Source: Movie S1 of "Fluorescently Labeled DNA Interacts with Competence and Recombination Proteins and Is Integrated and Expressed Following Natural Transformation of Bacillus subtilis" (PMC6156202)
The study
The authors give competent B. subtilis DNA carrying covalently attached fluorescent dyes and use microscopy to follow what happens to the DNA and the cells.

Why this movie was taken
It is a first test of transformation in a microfluidic chamber. The cells are B. subtilis 168 with xylose-inducible comK (amyE::Pxyl-comK) to raise competence. They received DyLight 650-labelled DNA carrying an IPTG-inducible gfp and an erythromycin-resistance gene, flanked by thrC sequences. Protocol: DNA in culture supernatant for 2 h, DNase I for 10 min, fresh medium for 1 h, then medium with erythromycin for 16 h; IPTG throughout; 37°C. Single panel: green is the GFP channel (GFP plus the cells' own background fluorescence); blue is probably the transmitted-light image. No DyLight channel is listed. The printed clock runs from 0 to 20 h 30 min, about 15 min per frame; whether zero is the moment of DNA addition is not stated. Scale bar 5 µm.

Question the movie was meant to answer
How do cells given this DNA behave over time in the chamber, in growth and in green signal relative to background?

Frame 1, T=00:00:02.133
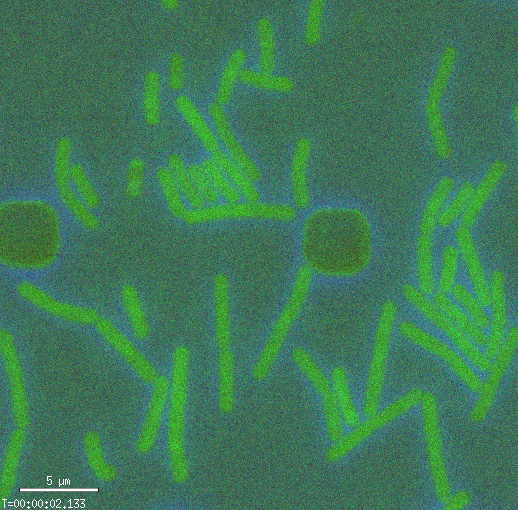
These *Bacillus subtilis* rods are being asked to take up foreign DNA, recombine it into their chromosome and live by it. Xylose-induced ComK, the master regulator of competence, switches on the uptake machinery. From other work, a pilus binds double-stranded DNA near the cell poles, ComEA holds it beneath the wall, and ComEC passes one strand into the cytosol (PMC8262900), where RecA pairs it with matching sequence. Here the thrC flanks should direct integration, after which IPTG allows GFP production and the erm gene protects ribosomes from erythromycin. Growth and GFP therefore report expression of the acquired genes, not uptake itself; no dye channel is listed, and no DNA-like spot is visible on the cells yet.

At the start the cells form a sparse single layer between the chamber's square pillars, with ample room to grow. They range from about 2 µm rods to 7 µm or longer, and some lie end to end or bend at joints, probably sister cells that have not separated, or cells whose division is delayed by competence. Nearly all look intact and similarly dim, with diffuse signal and no outstandingly bright cell; one very short rod left of the central cluster is pinched. That fits background fluorescence before any detectable GFP expression, with modest differences probably reflecting physiology or focus. One frame cannot reveal which cells are competent or already carry DNA.

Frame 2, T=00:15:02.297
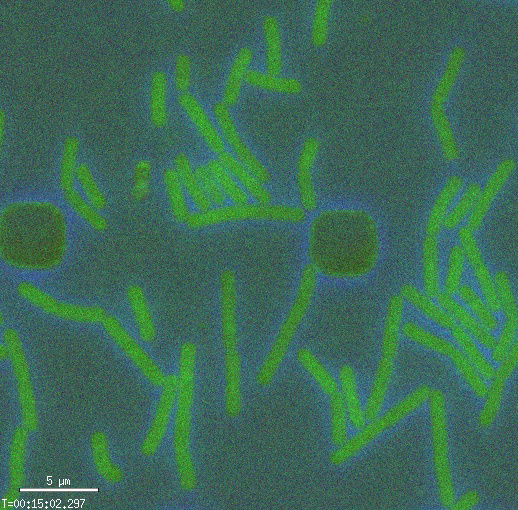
The cells are alive and growing, but slowly: seven long rods and chains lengthened by only about 2–5% in 15 minutes, implying a doubling time of roughly four hours or more if sustained. That is far slower than *B. subtilis* in rich medium at 37°C. Nutrient-depleted culture supernatant or recent loading into the chamber would explain it, and ComK could contribute: in other work, forced *comK* expression inhibits replication and division and lengthens cells (PMC12403567).

Several long rods now hinge more sharply near their middle, notably the isolated one on the right and some around the crowded group beside it. Those bends probably mark completed septa where autolysins are loosening the shared wall between sisters, although pushing by growing neighbours could also bend them. One very short rod left of the central cluster looks uneven and pinched, perhaps in poor condition.

No cell rises above background, so GFP expression is still undetectable. The slight overall dimming includes the pillars, so it does not report the cells.

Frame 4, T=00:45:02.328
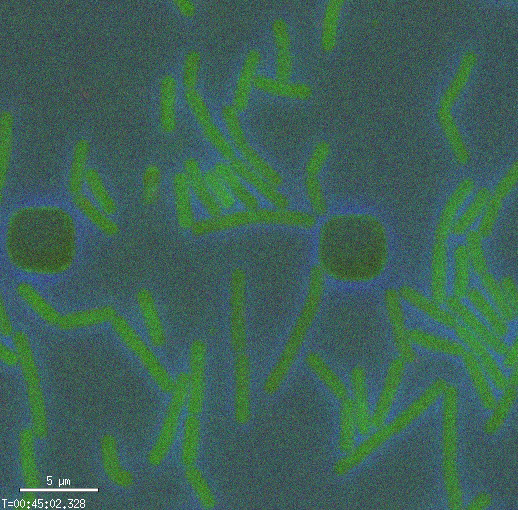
The rods are now completing cell separation while growing at very different rates. The clearest case is the long straight rod beside the crowded group. It hinged near its middle, then became two cells whose new ends slide past each other. A septum must already have divided it, with autolysins then cutting the shared wall. The chain near the left pillar also bends sharply at a new joint.

Over 30 minutes the fastest chains lengthened by roughly 15%, a doubling time near two and a half hours and faster than in the first quarter hour. The isolated central rod gained only about 7% and the hinged pair at far right almost nothing. Uneven ComK activity could explain the spread, but competence is not reported here. The short, uneven rod has not grown.

GFP expression remains undetectable. Cells have dimmed broadly, possibly through bleaching of their background fluorescence.

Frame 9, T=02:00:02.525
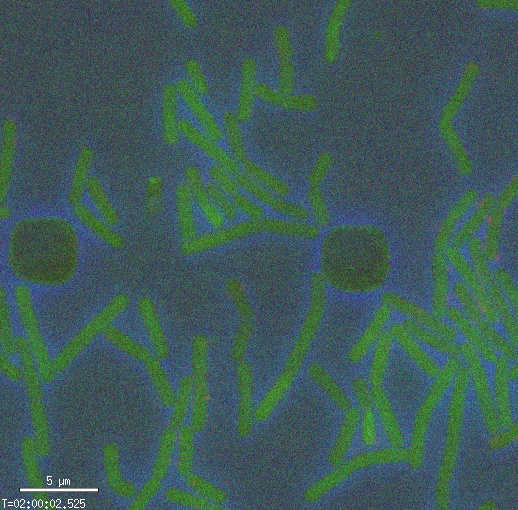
Material that behaves like the dye-labelled DNA has reached the cells. A signal distinct from GFP is absent until 30 minutes, appears as a few spots at 45 minutes, and reaches about eighteen spots by 2 h, many on rods of the crowded group at right. The medium itself gains a faint haze of this signal from about 1 h. DNA in the supernatant, some of it bound to cell surfaces, is the simplest reading, though no dye channel is listed. If so, the clock's zero lies about 45 minutes before the DNA arrived.

Two short segments also rise above the GFP-channel background: one half of a short jointed rod below the right pillar by 1 h 30 min, with its attached sister dim, and a segment at the lower edge of the upper central cluster by 1 h 45 min, almost as bright. Early GFP expression is possible. In pneumococcus, transformants can show a reporter within the hour, and the heteroduplex later gives one transformed and one parental daughter (PMC7350252). Tilt, overlap or poor health remain possible.

Growth stays uneven: the long diagonal rod beside the crowded group has divided, total length up by about half in 75 minutes, while the hinged pair gained only 1–2%. Joints buckle as sisters separate, even in the slow central rod. The patchy short rod remains arrested.

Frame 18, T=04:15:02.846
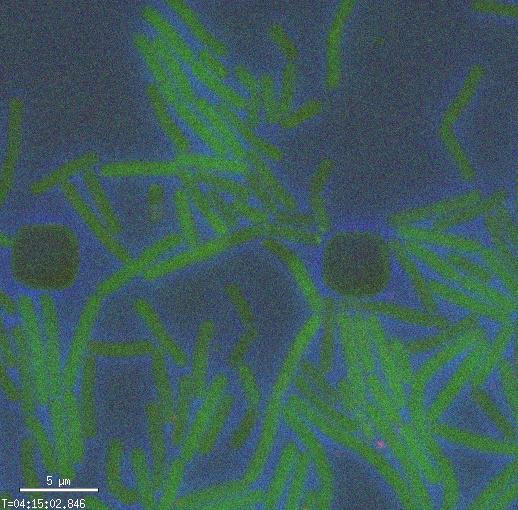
The DNA-like signal peaks and is then cleared, after which growth accelerates. Its spots number about 34 at 2 h 30 min but only about nine by 3 h, and the haze in the medium is gone between 2 h 15 min and 2 h 45 min. DNase and fresh medium would do this, and restored nutrients would explain what follows: from about 3 h growing rods lengthen, divide and push into parallel, partly overlapping bundles beneath the right pillar and in the upper central cluster. The kinked central chain and patchy rod barely grow, and the hinged pair gains about 5%.

One large spot, beside the pole of the bright short cell below the pillar from 2 h 15 min, outlasts the others and weakens. It could be DNA protected beneath the wall at a pole, as seen in other work (PMC8262900), or an aggregate on the chamber. A faint diffuse signal of the same kind also appears in some rods below the right pillar; its origin is unclear.

My two GFP candidates founded no bright lineage. The cell below the pillar stayed short and lost contrast at 4 h 15 min as its neighbours brightened; the segment in the upper cluster holds its brightness. That general brightening reaches even isolated growing rods but not the hinged pair, so it probably reflects the physiology of growing cells, not focus or overlap alone.

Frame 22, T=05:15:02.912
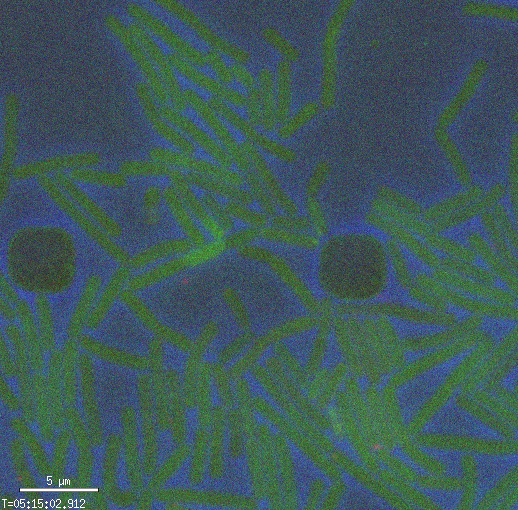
The clearest GFP candidates so far now form a V. Its upper arm is the short segment at the lower edge of the central cluster that has been bright since 1 h 45 min. Its lower arm is new: the end of the long rod lying along that edge brightens from about 4 h 30 min and shines by 5 h 15 min, while touching neighbours stay dim. Most cells lost about a fifth of their signal over the same hour, so focus or general autofluorescence explains this poorly, although overlap at the joint may add brightness. Both could be making GFP after integration, but the arms brightened nearly three hours apart, so nothing shows them to be sisters from one transformed cell. A short pale rod in the bundle below the right pillar is probably my first candidate, displaced by growth; its transmitted-light contrast has now changed too, so it may be tilted or dying.

Dim cells still grow, many lengthening 15–30%. If the DNA-like spots mark the DNA step, erythromycin arrived between about 3 h 30 min and 4 h and has not yet stopped them.

The large punctate signal stayed fixed relative to the pillars while cells rearranged around it, so my pole-uptake reading weakens: debris or DNA stuck to the chamber is likelier.

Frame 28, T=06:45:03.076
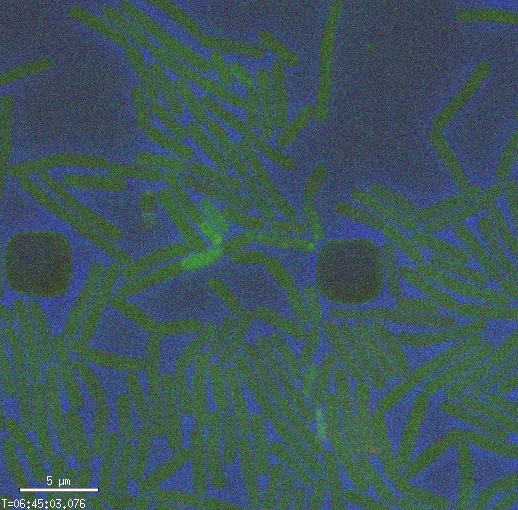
Growth of the dim majority is now losing pace, as expected if erythromycin is stalling ribosomes in cells without *erm*. Several isolated rods gained only about 5–15% in 90 minutes, against 15–30% in the previous hour. Sister walls still loosen and chains still buckle, such as the long rod below the V, so these cells are slowed, not halted. Crowding or nutrient limits could add to this, but open-lying rods slow too.

The bright V-shaped pair holds its signal while its neighbours remain dim, supporting sustained GFP expression. Yet the two cells have barely lengthened, so resistance has not given them a visible growth advantage. A paler body has appeared beside the upper one since about 6 h: perhaps a tilted or damaged relative. The similar pale rod in the lower bundle has not grown either, which favours a sick or tilted cell over a transformant.

Small bright foci also flicker along the rods reaching the right pillar; they could be protein aggregates or damage, and do not resemble diffuse GFP.

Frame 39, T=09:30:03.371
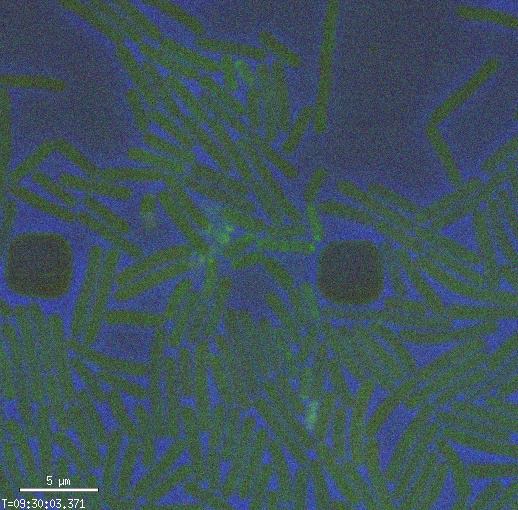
The best candidate transformants have died rather than founded a resistant lineage. The lower cell of the bright V held its diffuse signal until 7 h 15 min, then by 7 h 30 min had collapsed to a pale ghost. The upper one broke up later, leaving bright specks in faint debris by about 8 h 30 min. Such abrupt loss in one cell while its neighbours stay steady points to lysis releasing soluble fluorescent material, not bleaching. The trigger is unseen: failing wall synthesis, autolysins or prophage induction by DNA damage are possibilities. My reading of sustained GFP expression in transformants is therefore weaker, since the pair may have been dying, autofluorescent cells. A short rod in the upper cluster, slightly brighter than its neighbours by 7 h, also turns uneven and gains a bright focus by about 8 h 45 min.

The dim majority now barely elongates; isolated rods gained only about 5–10% in 2 h 45 min, consistent with erythromycin inhibiting translation. Yet sister cells still separate: the chains above the left pillar buckled and broke into shorter rods by 9 h 30 min, probably as autolysins cut septa already built. No growing bright lineage is apparent yet.

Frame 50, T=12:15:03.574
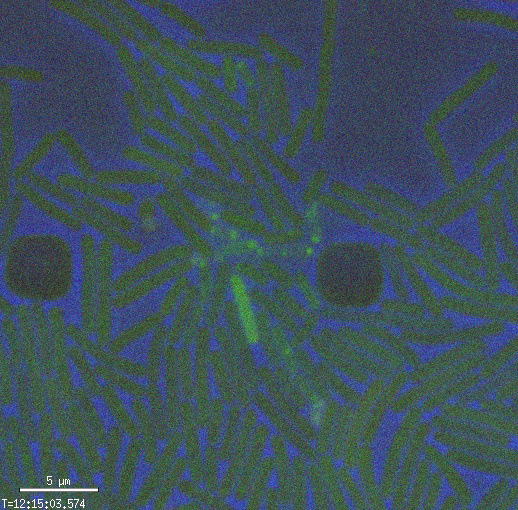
A new bright rod has appeared, while cells beside it die. Below the central cluster, a rod about 4.8 µm long first lights up at 10 h 15 min with a signal distinct from GFP, spread along its whole length. Over the next two hours that signal roughly halves while the GFP-channel signal about doubles, smooth and without foci. Sensitive cells should make little GFP under erythromycin, so a transformant translating integrated *gfp* would fit the later brightness. GFP alone would not explain the earlier signal, however; changed permeability, metabolism or autofluorescence could. The rod slid about 2.5 µm among its neighbours but has not lengthened, so resistance is unproven.

The foci-bearing rods at the right pillar have broken down. The horizontal one flared diffusely at 9 h 45 min and was already collapsing into specks at 10 h; the upright one brightened from then, stayed bright to 10 h 45 min and was a speckled ghost by 11 h. This supports my damage reading and shows that brightness can precede death.

The dim majority mostly shifts and rotates, with almost no elongation, consistent with sustained translation inhibition.

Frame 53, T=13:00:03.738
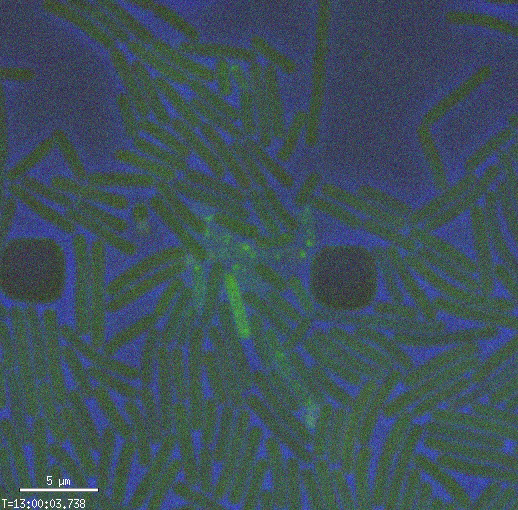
Growth arrest holds across the dim majority, while cell damage seems to spread locally around the debris between the pillars. The open-lying kinked pair near the upper right keeps its length for 45 minutes, as do most rods beside the left pillar, fitting continued erythromycin inhibition of translation.

Close to the bright candidate, a rod on its left turns pale and more diffuse by 13 h, with a focus at its upper end, and a pale haze grows beside the candidate's upper pole. Both resemble the ghosts left by earlier deaths, so these cells are probably losing wall or membrane integrity, although overlap with debris could contribute. Clustering might reflect shared ancestry or autolysins released by dead neighbours; the frames cannot distinguish these.

The candidate stays intact and bright, so it has outlasted the brief flares seen before the last deaths. That leaves GFP expression possible, but the rod has not lengthened (still about 4.7–4.9 µm) or divided, and its first signal was distinct from GFP, so an altered or stressed cell remains at least as likely. Functional erythromycin resistance is still unshown.

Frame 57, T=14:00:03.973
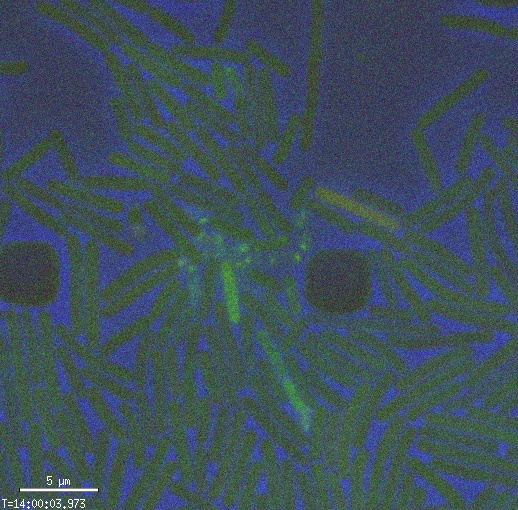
Damage keeps spreading among cells held by erythromycin, and another rod flares without growing. Below the bright candidate, a faint jointed body with specks, which I would have called debris, fills with diffuse signal by 13 h 30 min. By 14 h its lower half is the brighter, while its far end remains pale. New GFP synthesis is possible, but the earlier flares that ended in ghosts make failing physiology or rising autofluorescence at least as likely.

One rod above the right pillar begins the change the candidate began at 10 h 15 min. Faintly at 13 h 45 min, then clearly by 14 h, it gains the signal distinct from GFP along its whole length, with little change in shape, and its GFP-channel signal starts to rise too. That two separated rods start alike suggests a shared cell state. If a viability dye is present, this would report membrane permeabilization; no such dye is listed, and the channel that earlier showed DNA-like spots may simply be detecting altered autofluorescence.

The candidate remains intact but is slightly shorter (about 4.4 µm), through tilt or turgor loss, which weakens the case for functional resistance. The dim majority rearranges without clear elongation.

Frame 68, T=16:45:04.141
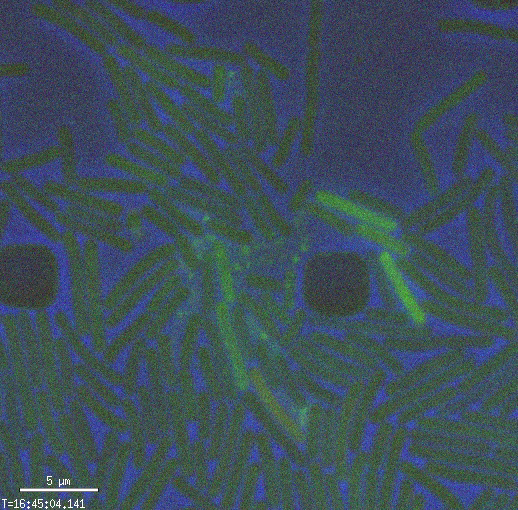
A repeated sequence in non-growing cells now explains the bright rods better than independent resistant lineages do. In each, the distinct signal jumps up within about 15–30 minutes and then decays, halving in roughly half an hour to over an hour, while the GFP-channel signal starts rising at the same time and climbs for one to two hours. The old candidate did this first, then the rod above the right pillar. From about 14 h 30 min to 15 h the rod below the old candidate, the rod beside the pillar (now the brightest) and a second rod alongside the upper one follow. Another rod near the ghosts gained the distinct signal at 16 h 30 min. None visibly elongates, so a late wave of resistant transformants is unlikely.

The cause stays open. A leaky cell should not synthesize GFP for hours, so simple permeabilization fits poorly. Stress autofluorescence is plausible, but in *E. coli* its green rise required new protein synthesis and did not appear under tetracycline, another translation inhibitor (PMC6092379). GFP is therefore not excluded.

The jointed body has faded into a speckled ghost, its lower half by 14 h 30 min and its upper by about 16 h. The old candidate has dimmed without growing. Most other cells remain dim and arrested, consistent with erythromycin.

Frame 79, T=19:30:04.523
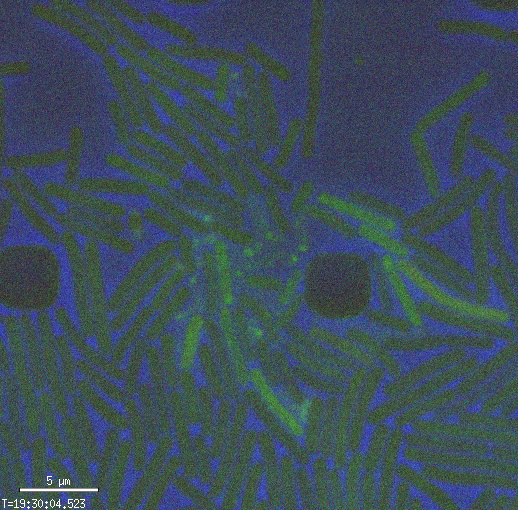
Cells held by erythromycin keep entering the same sequence, one after another, which points to a shared failing state rather than separate transformants. The lower rod that had just gained the distinct signal reached high GFP-channel brightness by 17 h 45 min. A short rod left of the ghosts followed, distinct from 18 h 15 min and mostly GFP-channel by 19 h 30 min. The long curved rod touching the earlier bright cell beside the right pillar joined at 19 h and is now mid-transition. Each time the distinct signal jumps up first and the GFP-channel signal overtakes it, and none of these cells visibly lengthens.

The signal then declines: the rod beside the pillar lost about a quarter of its brightness by 17 h and faded further, but kept its outline, so this is not the abrupt lysis seen earlier. Partial leakage, bleaching or changing autofluorescence, perhaps from oxidized flavins, could explain it. Spread near affected cells suggests local stress or shared ancestry. Some GFP remains possible, but without growth it does not demonstrate resistance.

The dim majority remains arrested.

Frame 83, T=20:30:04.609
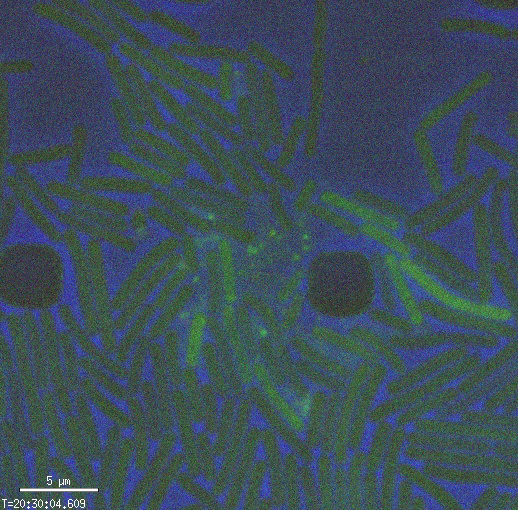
The last cell to enter the sequence clearly is still in transition, but its GFP-channel signal now dominates. In the long curved rod beside the right pillar that signal keeps rising, even and bright by 20 h 30 min, while the distinct signal has fallen by only about a third; its extent is unchanged. The short rod left of the ghosts keeps its brightness without elongating, while the lower rod dims but keeps its outline. Rods directly beneath the right pillar show at most a weak rise, beside a pale haze like that of earlier ghosts. Smooth, sustained brightness permits GFP in the cytosol, but lack of growth and the preceding distinct signal still favour altered physiology or autofluorescence.

The dim majority remains arrested, consistent with erythromycin. Thus no bright, growing lineage appears by 20.5 h, so this field does not demonstrate resistant transformants, though it cannot exclude non-growing GFP-expressing cells.

The protocol lasts about 19 h 10 min. If the DNA-like spots that began at 45 minutes mark DNA arrival, erythromycin came near 4 h at the latest and the protocol ended shortly before the last frames, which fits the slowing after 5 h.

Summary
Competent *B. subtilis* takes in one DNA strand and can recombine it through matching flanks. Here, *gfp* reports expression of the acquired genes, while *erm* should let transformants grow in erythromycin. At 0 h, sparse, similarly dim rods were growing slowly. From about 45 minutes, spots distinct from GFP collected on and around the cells, peaked at 2.5 h and were mostly gone by 3 h, as expected for labelled DNA followed by DNase and fresh medium. The rods lengthened unevenly, split at septa and buckled, then grew vigorously from about 3 h, crowding the space between the pillars. Elongation slowed after about 5 h and had nearly stopped by 9.5 h, although sister cells still separated. This fits translation inhibition by erythromycin arriving near 3.5–4 h, but crowding may contribute.

Two short segments brightened at 1.5–1.75 h without founding a lineage. One became an arm of a bright V completed by 5.25 h, which collapsed into ghosts and specks between 7.25 and 8.5 h. From 10.25 h, and repeatedly from about 14 h, arrested rods gained a diffuse signal distinct from GFP, then brightened in the GFP channel. At 20.5 h several remained bright, without visible growth; most cells remained dim.

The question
The movie answers this partly. Growth is clear: a sparse population multiplies (0, 2 and 9.5 h), then the dim majority stays arrested (14 and 20.5 h). Signal is less clear. Most cells never rise above background, while a few become distinctly brighter (5.25, 14 and 20.5 h). None is seen to found a bright, growing lineage, the strongest evidence expected here for integration, expression and resistance together. Some bright cells may contain GFP, but lysis and the preceding distinct signal make altered physiology or autofluorescence a serious alternative. In the study's companion movies, cells without DNA also slow to a near stop, while another field given labelled DNA fills with dividing cells in antibiotic. The no-DNA movie has only phase contrast, so it cannot serve as a control for brightness. One field cannot show that transformation succeeded, failed or was rare.

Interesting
1. Non-growing rods repeatedly gain a diffuse signal distinct from GFP within about 15–30 minutes, which then fades as GFP-channel brightness climbs for one to two hours (10.25–20.5 h). This could reflect permeability, redox or flavin changes, or GFP in an altered state. In *E. coli*, green stress autofluorescence needed new protein synthesis (PMC6092379), so its rise under erythromycin would be unexpected. The order is fairly certain, the cause unknown. Compare no-DNA and no-*gfp* cells by spectral imaging, with a viability dye.

2. Death and brightening cluster around the debris between the pillars. Autolysins, prophage release or shared ancestry could explain this. The clustering is moderately convincing, but crowding there may bias it. Track lineages and test prophage-cured and autolysin-deficient strains.

3. The isolated hinged pair, far from the crowd, lengthened only from about 7.5 to 9.2 µm (roughly a quarter) by 9.5 h and then held, while neighbours multiplied. It also failed to brighten when growing rods did at about 4.25 h. High ComK could restrain it, since forced *comK* expression blocks replication and division (PMC12403567), though damage is possible; confidence is low. Follow a *comG* reporter alongside growth, with and without xylose.

